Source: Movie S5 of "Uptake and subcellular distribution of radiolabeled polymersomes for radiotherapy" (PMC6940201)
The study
The authors give cultured cells polymersomes, hollow nano-carriers self-assembled from block copolymers (polybutadiene and polyethylene oxide) and intended to carry alpha-emitting radionuclides. They use several kinds of microscopy to ask how cells handle these particles.

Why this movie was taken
It is part of the live imaging of compartments that may handle the particles. Human prostate epithelial cells (PNT2C2) transiently express Rab4a-YFP, used as a marker of early endosomes (green). Polymersomes carry a fluorescent membrane dye, by the paper's usual labelling PKH26 (red); the size is not stated for this movie, but related experiments used about 80 nm. Single view, spinning disk confocal. The printed clock runs from 0 to 300 s over 301 frames, so about 1 s per frame. Scale bar 10 µm. The time since polymersomes were added is not stated.

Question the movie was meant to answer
How do the Rab4a-labelled compartments behave over a few minutes, and where are the polymersomes relative to them?

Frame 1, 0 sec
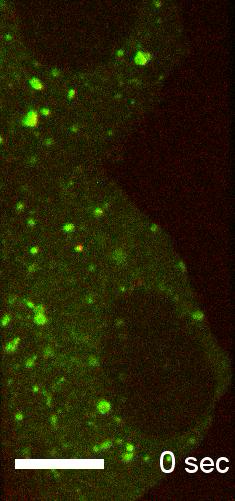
Rab4a is a small GTPase that cycles between the cytosol and early endosome membranes. In its GTP-bound form, it helps sort internalised receptors and membrane into carriers that return quickly to the cell surface (PMC10323252). Nano-carriers taken up by endocytosis would normally reach such sorting endosomes first, then either recycle or move on to late endosomes and lysosomes as the compartments mature. The movie asks where polymersomes sit along this route, and how the Rab4a compartments move and change over five minutes.

At the start, the PNT2C2 cytoplasm holds many separate Rab4a-YFP compartments, from faint dots near the resolution limit to bodies 1-2 µm across. The larger ones are probably enlarged or clustered endosomes, perhaps helped by overexpression. They crowd the cytoplasm beside the lower nucleus, with a few near the cell margin. A cytosolic haze of Rab4a surrounds the dark nucleus, consistent with a soluble pool; a second nuclear region lies above, probably in a neighbouring cell.

Polymersome dye is scarce. The clearest spot overlaps or touches a small Rab4a punctum in mid-cytoplasm. A weaker signal edges one side of a large Rab4a body below the upper nucleus, where bleed-through from bright YFP is also possible. Cargo inside an endosome, two adjacent organelles, or movement between channel exposures could each explain the overlap; shared movement would favour a physical association.

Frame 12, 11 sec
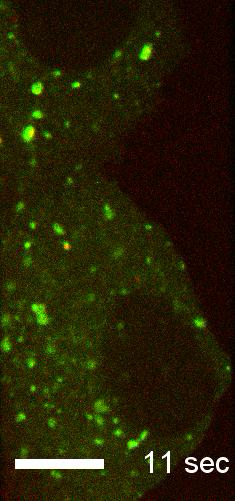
The cell shuttles its Rab4a compartments in short, independent runs while the nuclei and cell outline hold still, so whole-cell drift cannot explain them. A compartment at the cell margin beside the lower nucleus moves about 1.5 µm along the edge by 6 s, then goes roughly halfway back by 11 s. Such reversals probably reflect kinesin and dynein competing on microtubules; purified dynein and kinesin-3 on one vesicle are enough to give runs, pauses and reversals (PMC10662051).

The clearest polymersome spot barely moves until about 6 s, then shifts some 1.4 µm overall with Rab4a signal still attached. This shared movement supports cargo inside or tethered to that endosome over a chance overlap. The large body below the upper nucleus keeps dye signal on one side while travelling about 1.5 µm. That signal exceeds what equally bright Rab4a bodies nearby show, so some polymersome cargo is likely there too, though the Rab4a signal is bright enough to make the comparison uncertain.

A small neighbour touches that body, then a gap opens by 11 s, suggesting brief contact rather than fusion. Below the lower nucleus, Rab4a bodies form an elongated pair, perhaps a stretching or docked endosome.

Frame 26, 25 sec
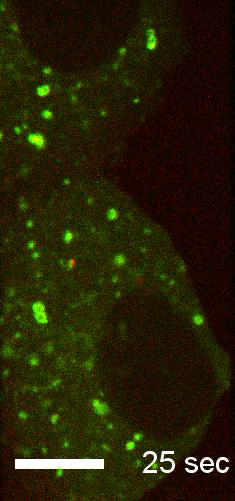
The clearest polymersome spot travels with Rab4a membrane for a second run: it advances about 1.8 µm between 13 and 18 s, then slows, with Rab4a signal overlapping or beside it throughout. Continued co-movement strengthens the case for cargo inside or tethered to an endosome. A fainter dye patch at the top of the lower nucleus stays put without an obvious Rab4a partner, so it may be in a compartment lacking Rab4a or lie out of focus.

The Rab4a compartments are also remodelling. A two-lobed endosome above the lower nucleus gives way by 13 s to a compact body and a dimmer punctum, which lie nearly 3 µm apart by 25 s. This fits fission of a carrier, though separation of two touching organelles would look the same. The large body in the upper cell extends a thin tail at 23 s, possibly a sorting tubule.

The marginal endosome continues its reversed run past its starting point, moving about 2 µm along the edge toward the upper cell by 18 s, then comes back by 25 s. Opposite-going runs of similar length fit alternating control by opposing motors.

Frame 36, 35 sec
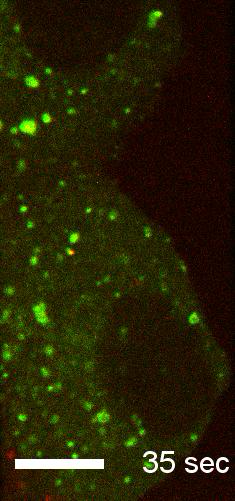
The polymersome-bearing endosome makes a third run and approaches another Rab4a compartment without merging. Its dye holds still until about 27 s, then moves with attached Rab4a signal to within roughly 1.3 µm of the compact body ahead. That body briefly stretches, but at 35 s the two remain distinct, so this looks like a passing approach, with no sign of fusion.

Transport elsewhere stays intermittent. The elongated endosome near the upper nucleus reorients around 30 s and travels about 3 µm, while the marginal endosome is nearly still. The large upper-cell body stretches, then becomes compact and jumps over 1 µm by 35 s, perhaps as membrane tension or motor pull changes. Its dye-channel signal sinks to little above the bleed-through level for most of this interval and recovers by 34-35 s, while its Rab4a stays bright throughout. Bleed-through would follow Rab4a, so this independent change favours a little real polymersome cargo that turns or moves in depth.

Dye patches without Rab4a appear briefly just outside the upper cell at 30 s, and others shift near the lower cell's base. These are probably free polymersomes or clusters drifting in the medium.

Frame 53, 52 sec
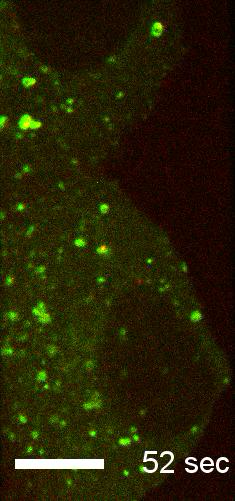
The polymersome-bearing endosome makes its longest run so far and reaches another Rab4a compartment. Its dye and Rab4a signal stay nearly in place until about 44 s and edge past the compact body without merging. Most of the run then happens between 48 and 51 s, when the dye covers about 2.7 µm, or roughly 0.9 µm per second, a speed that fits motor transport along a microtubule. At 49 s the dye is drawn into a streak with little Rab4a overlap, probably from fast travel between or during channel exposures, though a stretched carrier is possible. By 51-52 s it caps a Rab4a body where a dimmer one had been waiting, so the two have probably docked or begun to fuse; overlap in depth remains possible.

In the upper cell, a neighbour closes on the large Rab4a body, touches it by about 44 s and stays joined. This contact outlasts the earlier brief one, suggesting tethering or early homotypic fusion, but two lobes remain visible. The dye patch above the lower nucleus stays put, still without a clear Rab4a partner.

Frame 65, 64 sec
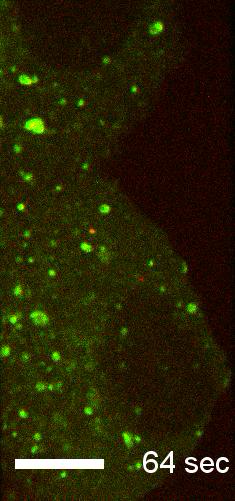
The polymersome cargo separates from the Rab4a body it reached at 52 s, so the suggested fusion now looks unlikely; a brief dock or crossing fits better. The dye creeps about 2 µm away over 12 s, much slower than its last run, while a faint, diffuse Rab4a patch stays behind. Rab4a on the dye dims as it leaves but does not vanish: at 64 s it is still about two and a half times the surrounding cytosol. The carrier has therefore probably left with a smaller Rab4a-coated membrane of its own; part of the dimming may come from losing the overlap with the larger body or from focus.

In the upper cell, the lobes of the large Rab4a body draw together into one compact mass by 64 s. This strengthens the case for homotypic fusion, although tight clustering remains possible. Beside the lower nucleus, a lobed Rab4a cluster likewise becomes a rounded body about 2 µm across with a dimmer centre, as expected for Rab4a on the limiting membrane of an enlarged endosome. The dye patch above that nucleus still stays put.

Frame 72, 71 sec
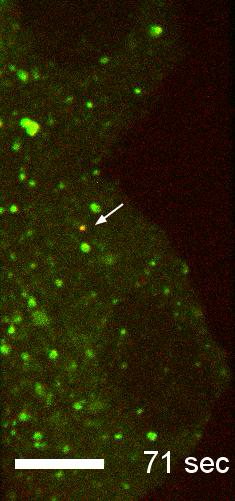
The polymersome carrier keeps its Rab4a and brightens, so the cargo has stayed on the Rab4a-positive pathway. Its dye creeps only about 1 µm in 7 s. Rab4a on it stays above twice the cytosolic level until 68 s, shows against one side by 69 s, where the authors' arrow appears, and reaches about four times cytosol as it overlaps the dye at 71 s. A small focus change or a turn that brings its coated side into view could explain this, as could further Rab4a recruitment; docking with a new small Rab4a carrier would look similar.

In the upper cell, the compact Rab4a mass resolves into two joined lobes again from 68 s, which weakens the earlier case for fusion and favours tight, persistent docking. Below it, a smaller endosome elongates and becomes two puncta about 1.3 µm apart by 71 s, consistent with fission, though a faint neighbour was already there.

The rounded body beside the lower nucleus and the marginal endosome both fade. Both nuclei also lose contrast while small Rab4a puncta appear around the margin, so the focal plane has probably dropped slightly; Rab4a release is not needed to explain it.

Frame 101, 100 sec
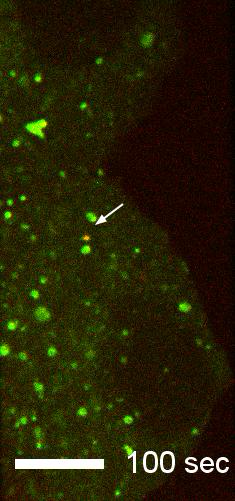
The polymersome carrier moves up to a Rab4a body, touching it around 74-75 s, and then stays beside it without mixing. Its dye covers about 1.2 µm by 76 s, then largely stalls, remaining roughly 1-1.7 µm from that body through 100 s. About 25 s side by side suggests loose tethering or a shared pause on the cytoskeleton, although chance proximity is possible. Rab4a on the dye spot stays three to four times the surrounding cytosol, so the cargo sits in a small Rab4a-positive endosome of its own, distinct from its larger neighbour.

In the upper cell, the joined Rab4a bodies lengthen until 81 s, part at 83 s with a clear gap by 86 s (centres about 2.6 µm apart), rejoin by 90 s and form an arrowhead by 100 s. The dye signal leaves with the smaller piece, though the larger holds about twice the Rab4a, and it stays at that end after they rejoin. Bleed-through would do the reverse, so the smaller endosome probably carries polymersomes. Reversible docking without mixing explains this better than complete fusion, though fission and renewed contact remain possible. The arrowhead's arms may be lobes or short tubules.

A bright Rab4a body reappears at the lower cell's margin by 81 s, supporting a focus shift over Rab4a release if it is the faded marginal endosome.

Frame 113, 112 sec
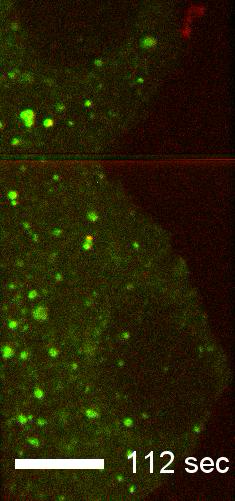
The polymersome carrier and the Rab4a body beside it come into contact. The cargo hardly moves. The Rab4a body closes most of the gap, touching it by about 106 s and staying attached through 112 s, with dye and body centres about 0.8-1 µm apart. This supports active docking over the chance proximity considered earlier, perhaps through endosomal tethers. The dye still caps one side, so mixing is not shown.

In the upper cell, the arrowhead straightens by 102 s and splits by 104 s, and the pieces drift to about 2.5 µm apart. This fits undocking or fission. The smaller piece again leaves with most of the dye although the larger holds more Rab4a. A second parting with the same division of dye strengthens the case for real cargo confined to that endosome, and for contacts that do not mix contents.

The marginal endosome moves about 1 µm along the edge and fades by 108 s; a focus shift remains likely. A large dye patch appears outside the upper cell at 112 s, probably a polymersome aggregate drifting in the medium.

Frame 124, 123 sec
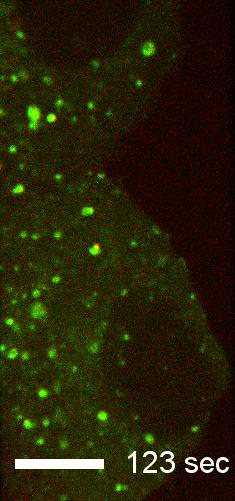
The polymersome cargo and the Rab4a body it reached now travel as a unit, drifting together by about 1.1 µm over 11 s. Their centres stay roughly 0.6-0.8 µm apart and the dye still caps one side. Shared movement after contact strengthens the case for stable docking or a common compartment; persistent asymmetry means full content mixing is still not shown. The slow pace contrasts with the faster cargo runs earlier.

In the upper cell, the separated pieces do not rejoin and stay about 2 µm apart. The smaller keeps its dye-channel signal, while the larger switches between lobed and compact shapes and ends with a dim tail. Just below them, a body and its small neighbour become one compact object by 116 s, then an elongated one, consistent with fusion or with rotation in depth.

Below the lower nucleus, an endosome makes a directed run of about 3 µm. The extracellular dye patch nears the upper cell's edge at 114 s and is gone by 116 s, with no visible uptake.

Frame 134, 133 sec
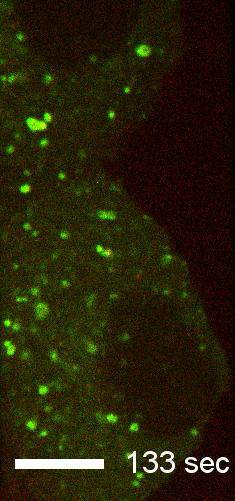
The polymersome cargo begins to pull away from the Rab4a body it had been travelling with. The dye swings from the top of the body to its side by 125 s. From about 130 s the pair stretches into two lobes, and by 133 s the dye lies roughly 1 µm from the compact Rab4a end. Rab4a signal still overlaps and bridges toward the dye, so this could be early fission of a cargo-bearing domain or undocking of a carrier with its own Rab4a. Either way, the cargo stays segregated, weakening the case for a fully mixed compartment.

In the upper cell, the large body's tail separates by 128 s as a punctum and ends about 2 µm away, consistent with carrier release. The smaller, dye-bearing piece closes in and rejoins the large body by 130 s. Its dye-channel signal stays at that end, favouring renewed docking over fusion. An endosome nearer the lower cell suddenly shifts over 1 µm and lengthens at 133 s, perhaps blurred by a fast run.

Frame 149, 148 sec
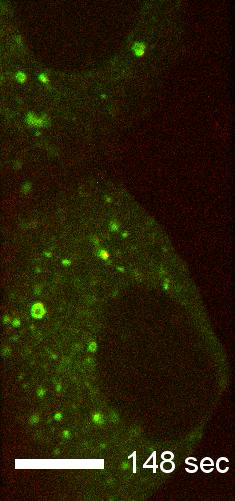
The polymersome cargo completes its separation and keeps Rab4a of its own. By 136 s a clear gap separates it from the compact Rab4a end, and their centres stay about 1.1-1.6 µm apart until that end blurs after 144 s. The bridge seen at 133 s has gone, which fits fission of a cargo-bearing domain or undocking of two endosomes. Rab4a on the cargo endosome is now strong and overlaps the dye, which again sits to one side. It brightens and looks wider than before the contact, so it may have gained membrane from its partner, although better focus could exaggerate this.

From about 139-140 s the focal plane appears to shift, probably higher into the cells: the nuclei sharpen while many peripheral endosomes dim. Fading of the partner body and the joined upper-cell bodies therefore need not mean Rab4a loss. Beside the lower nucleus, the new plane cuts an endosome nearly 2 µm wide into a clear ring, supporting Rab4a on its limiting membrane around a Rab4a-free lumen. The ring carries no obvious polymersome dye.

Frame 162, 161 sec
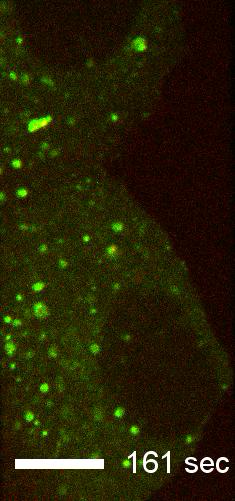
The polymersome cargo stays with Rab4a and wanders slowly, netting only about 1 µm in 13 s. The dye overlaps a Rab4a body throughout, as expected for cargo inside or on an endosome between motor-driven runs.

In the upper cell, the joined Rab4a bodies brighten from 150 s while the ring-shaped endosome beside the lower nucleus stays sharp, so they probably rise into the focal plane. They form a rod nearly 3 µm long that tilts as one unit by 161 s and does not separate. Its dye-channel signal is strongest toward one end, which fits tightly docked endosomes or a fused compartment with segregated cargo; bleed-through remains possible.

Between 159 and 161 s the focus seems to drop back. The lower nucleus's edge softens, Rab4a puncta appear over it and the ring fills in, so neither change implies sudden trafficking or Rab4a entering the lumen. A dye aggregate outside the upper cell at 154 s is gone by 157 s, with no visible uptake.

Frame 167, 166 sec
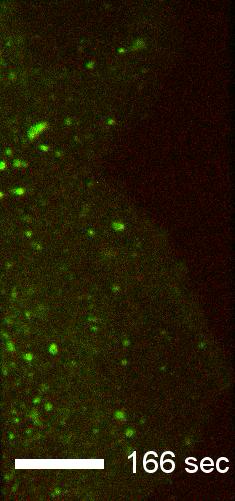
The endosomes hold their places while the focal plane keeps dropping, probably toward the cell base, so most fading here is not Rab4a release. The nuclei lose contrast, Rab4a puncta appear across the lower nucleus, and the ring-shaped endosome beside it disappears. The polymersome cargo blurs from 163 s and its dye and Rab4a signal are barely visible by 166 s, with less than 1 µm of displacement. It has probably been left above the plane rather than released or degraded.

The stationary dye patch at the top of the lower nucleus behaves differently: it sharpens into a compact spot at 162-164 s, then dims. Even in better focus it shows no Rab4a partner, which strengthens the case for polymersomes in a Rab4a-negative compartment or stuck at the cell surface.

In the upper cell, the rod tilts further and curves without dividing. Below it, a rounded endosome extends to one side at 163 s and becomes a close pair by 164-165 s, consistent with budding or with a neighbour entering focus.

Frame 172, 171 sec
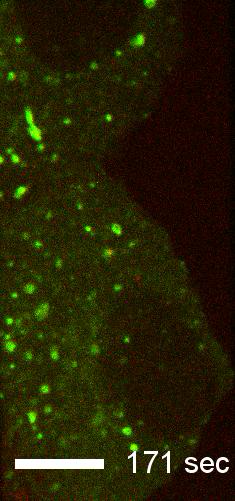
The polymersome cargo stays with its Rab4a endosome. From 169 s the focal plane appears to jump back up, since both nuclei darken and sharpen while many Rab4a puncta brighten together. The dye spot and its overlapping Rab4a return less than 1 µm from where they blurred, which supports the earlier reading that the carrier had left focus and had not been released or degraded. The dye patch at the top of the lower nucleus also comes back into focus in the same place, still without a Rab4a partner, so it is probably a fixed deposit slightly below the cargo endosome's level.

In the upper cell, the joined Rab4a bodies swing from tilted to upright by 169 s, then take on a rounded body with a narrow arm by 170 s. At 171 s they span nearly 4 µm and lean the opposite way. This is probably motor pulling on a tubule or on a docked, elongated endosome, although the new plane may expose an arm that was already there. A small endosome nears the rounded end, with no merging shown.

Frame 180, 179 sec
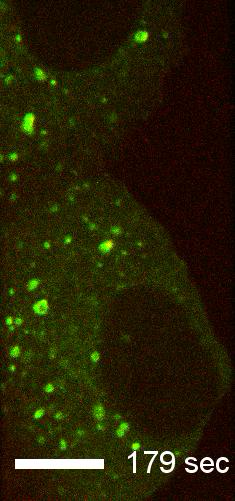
The polymersome cargo stays docked to, or inside, its Rab4a endosome, which brightens from 174 s. It moves less than 1 µm, and by 179 s the dye again caps one side. Other endosomes dim as the nuclei sharpen and the ring-shaped endosome beside the lower nucleus regains its dim centre. The plane is therefore probably still rising, so the brightening need not mean Rab4a recruitment. The stationary dye patch fades by about 176 s, suggesting that it lies lower, perhaps near the basal surface.

In the upper cell, the long Rab4a structure resolves into two bodies by 172 s, with dye-channel signal on the nucleus-facing one. They draw together into a mass about 2.5 µm long by 179 s. This favours reversible docking over the single tubule I considered at 171 s.

Between the cells, an elongated endosome dims and becomes two puncta by 175 s, about 2.2 µm apart at 179 s, consistent with fission or separation of docked vesicles. A dye aggregate outside the cells drifts past at 175-176 s without visible uptake.

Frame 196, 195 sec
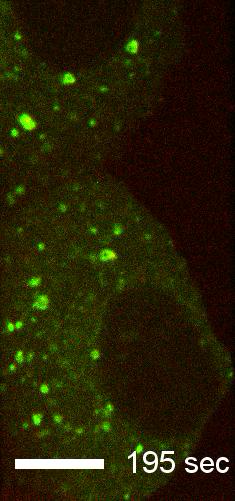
The polymersome cargo remains with its Rab4a endosome, in a slow phase. Dye and Rab4a signal move together by about 1.1 µm over 16 s, mostly after 184 s. The endosome widens to roughly 1.7 µm and shows a dimmer centre inside a Rab4a rim at 188-190 s and again from 193 s, so it now looks like a small vacuole. The dye sits about 0.6 µm off centre, on the margin-facing side of the rim. This fits cargo confined to part of one endosome, or held in a docked neighbour, without full mixing; part of the widening may be rotation or focus.

In the upper cell, a Rab4a endosome travels about 3 µm along the nucleus, covering half of that by 182 s before slowing. A faint curved tubule about 2.3 µm long appears nearer the cell margin at 184 s. Two puncta replace it by 187 s and drift to about 4 µm apart by 195 s. This is consistent with tubule fission into carriers, but puncta were already nearby, so blurred transport is possible.

The large joined Rab4a mass tilts and becomes more compact without separating, consistent with tight docking or fusion. A small endosome runs nearly 2 µm toward it after 192 s but stops short, leaving a gap.

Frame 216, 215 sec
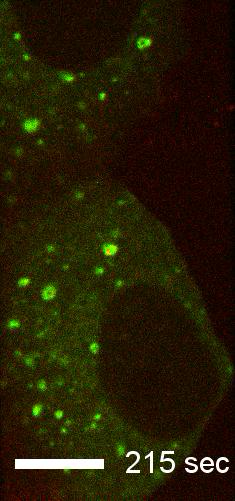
The polymersome cargo now looks enclosed by its Rab4a endosome. The endosome shows a Rab4a rim around a dimmer centre by 198 s, with the dye still on its nearer-to-margin side. The dye shifts inward from about 205 s and stays largely surrounded by Rab4a through 215 s, although the whole endosome moves less than 1 µm. This favours cargo rolling or diffusing within a lumen over a permanently docked neighbour, so my repeated "cap" may partly reflect viewing angle. A docked pair rotating in depth could look similar.

A small Rab4a endosome passes below as the cargo endosome bulges toward it at 205-208 s. They then separate to about 2.6 µm, so no fusion is shown.

Farther from the lower nucleus, two puncta about 1 µm apart close up by 198 s and remain one elongated body from 202 s, consistent with fusion or tight docking. Dye beside it at 212 s is gone by 215 s, so uptake is not shown. An upper-cell endosome resolves into a Rab4a ring, indicating another enlarged vacuole.

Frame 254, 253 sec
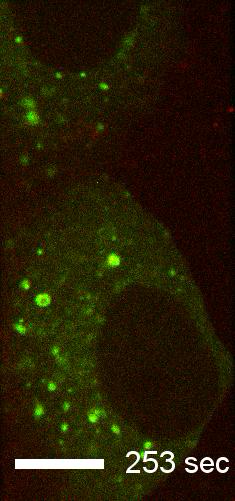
The polymersome cargo appears to move around inside one Rab4a endosome, strengthening the 215 s reading of enclosure. The dye lies near the centre at 221 s. It fades at 228-231 s, but the whole endosome dims with it while a bright body in the upper cell sharpens, so this is probably a brief focus drop rather than loss of cargo. The dye then sits on the margin-facing side at 234-240 s, on the other side by 244 s and nearer the middle by 247-250 s. It stays within or against Rab4a and within about 0.4 µm of the centre while the endosome shifts only about 1.2 µm overall, although rotation of the whole endosome could look similar. A small Rab4a neighbour approaches at 234 s, and a short projection appears by 247 s; this could be a sorting tubule or brief docking.

In the upper cell, a Rab4a body leaves the nuclear edge and travels about 5 µm, reaching the large body by 253 s. Two lobes remain, so docking is better supported than fusion.

Near the lower nucleus's base, a Rab4a loop appears at 234 s and becomes a lobed cluster, perhaps remodelling or entering focus. The ring-shaped endosome persists without clear polymersome cargo, suggesting that enlargement does not require visible particle loading.

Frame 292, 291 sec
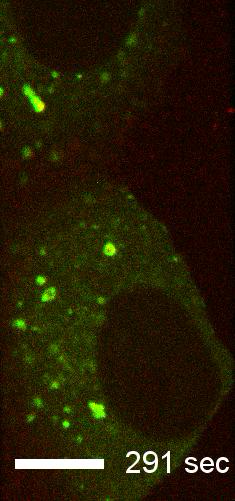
The polymersome cargo stays with its Rab4a endosome, which ends only about 1.3 µm from where it began. Most of that comes in one shift: at about 260-264 s the endosome dims, probably moving partly out of focus, and slips some 1.5 µm back toward its earlier place. Its dye is hard to see until it sharpens again at 268 s. Dye lies across one side at 278 s and within a Rab4a-edged body at 291 s, again fitting cargo mobile inside a lumen.

In the upper cell, the body that came from the nuclear edge and the older large body separate by 266 s to about 3 µm, rejoin by 278 s and stay joined. A narrow waist at 285 s favours renewed docking over complete fusion. Dye remains on the older body, at the end away from the nucleus, while the newcomer carries little despite bright Rab4a. Uniform bleed-through would not explain that asymmetry, so real polymersome cargo is likely.

Beside the lower nucleus's base, neighbouring Rab4a bodies become one large body with a dimmer centre by 278 s and do not separate, consistent with fusion or tight clustering. The ring-shaped endosome's small neighbour closes on it by 264 s and is not distinct at 266-272 s; one reappears against it at 278 s and lies about 1.8 µm away by 291 s. Transient docking or fusion followed by fission could explain this, as could movement through focus.

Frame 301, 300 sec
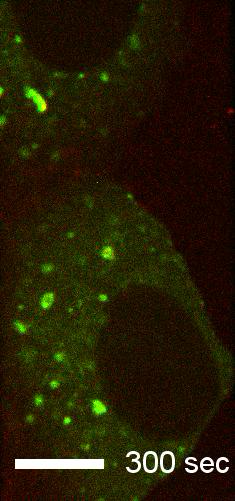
The polymersome cargo ends the movie still with its Rab4a endosome, which shifts only about 0.6 µm. The dye lies against the margin-facing side of the Rab4a rim at 292-294 s and near the centre at 296 s, again fitting cargo mobile in a lumen. It then fades with the endosome and at 298-300 s is no brighter than Rab4a bodies without cargo, most simply by leaving focus; release cannot be judged from so few seconds. A small Rab4a punctum approaches from above at 294-297 s and is no longer distinct at 300 s; docking, fusion or loss of focus could explain this.

The ring-shaped endosome's neighbour moves away quickly from 292 to 296 s, then stays about 3.6 µm off, showing that it is now a separate organelle. The body at the lower nucleus's base cycles between notched and compact shapes without dividing, which fits flexible membrane or tightly packed endosomes.

In the upper cell, the joined bodies form a curved rod whose waist is less evident. Dye remains concentrated at its far end, so either partial fusion with segregated cargo or tight docking is possible. Overall, the clearest intracellular polymersomes remain Rab4a-associated, with no lasting exit seen.

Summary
Rab4a marks early endosomes that sort internalised material, in part for quick return to the surface. In these cells, its compartments move in short runs with pauses and reversals, probably driven by microtubule motors. They repeatedly meet, stay joined and part, as in the upper cell at 83-90, 104, 130, 172 and 266-278 s. This fits reversible docking better than repeated complete fusion.

The clearest polymersome spot begins on a small Rab4a punctum and makes fast runs at 13-18, 27-30 and 48-51 s (up to about 0.9 µm per second). It leaves a Rab4a body after 52 s with dimmer Rab4a of its own, still about two and a half times cytosol at 64 s. From about 76 s it stalls beside another Rab4a body, which contacts it near 106 s; the two drift together, then separate at 133-136 s. The cargo keeps its own Rab4a endosome, and from about 188 s it appears to sit in a slow, Rab4a-rimmed compartment some 1.7 µm wide.

Focus shifts from about 139 s, the lowest plane near 166-168 s, and the higher plane late in the movie explain much of the apparent fading and limit endosome counts.

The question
The movie answers partly. Rab4a compartments are clearly dynamic over minutes: they move, change shape and change partners. The clearest intracellular polymersome signal is on or inside one whenever it is in focus. Joint movement at 13-18 and 112-123 s, and the Rab4a-rimmed body at 198-215, 257 and 291-292 s, are the best evidence. One upper-cell endosome probably carries dye too: its signal exceeds that of equally bright Rab4a bodies and leaves with the smaller, less Rab4a-rich piece at 83, 104 and 172 s. Bleed-through alone would not do this, though bright YFP keeps some doubt. A stationary patch near the lower nucleus never gains Rab4a. Of roughly 35-70 Rab4a compartments visible at a time, only one or two carry clear dye. Entry, recycling, release and transfer to lysosomes are not shown, and dye does not prove intact particles.

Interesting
1. The cargo slows before, not after, its lasting contact with a Rab4a body: about 2.7 µm in 3 s before 52 s, but mostly under 1 µm per 10 s from 76 to 105 s, with contact only at 106 s. It stays within about 2 µm after 179 s. It may have left its track or been tethered, and the later, larger endosome may be harder to pull. Confidence is moderate for the order, low for the cause, from one carrier. Tracking many carriers with labelled microtubules, with and without dynein inhibition, would test it.

2. The dye moves between the margin-facing side and the middle or other side of the Rab4a rim (202-208 and 234-250 s), suggesting particles loose in a lumen rather than fixed to its membrane. Confidence is moderate, because the whole endosome could rotate. Fast 3D imaging with a luminal dextran and a second membrane marker would separate these.

3. Joined endosomes stay lobed or part again, and in the upper cell the dye stays with one piece through repeated partings. In worms and HeLa cells, endosomes meet in kiss-and-run contacts that pass cargo (PMC9359993); here contact occurs without visible sharing of particles, perhaps because they cannot pass a narrow connection or because the membranes only tether. Confidence is moderate for docking, low for mechanism. Photoactivating a luminal marker in one lobe, with single-label bleed-through controls and tether depletion (for example EEA1), would test it.

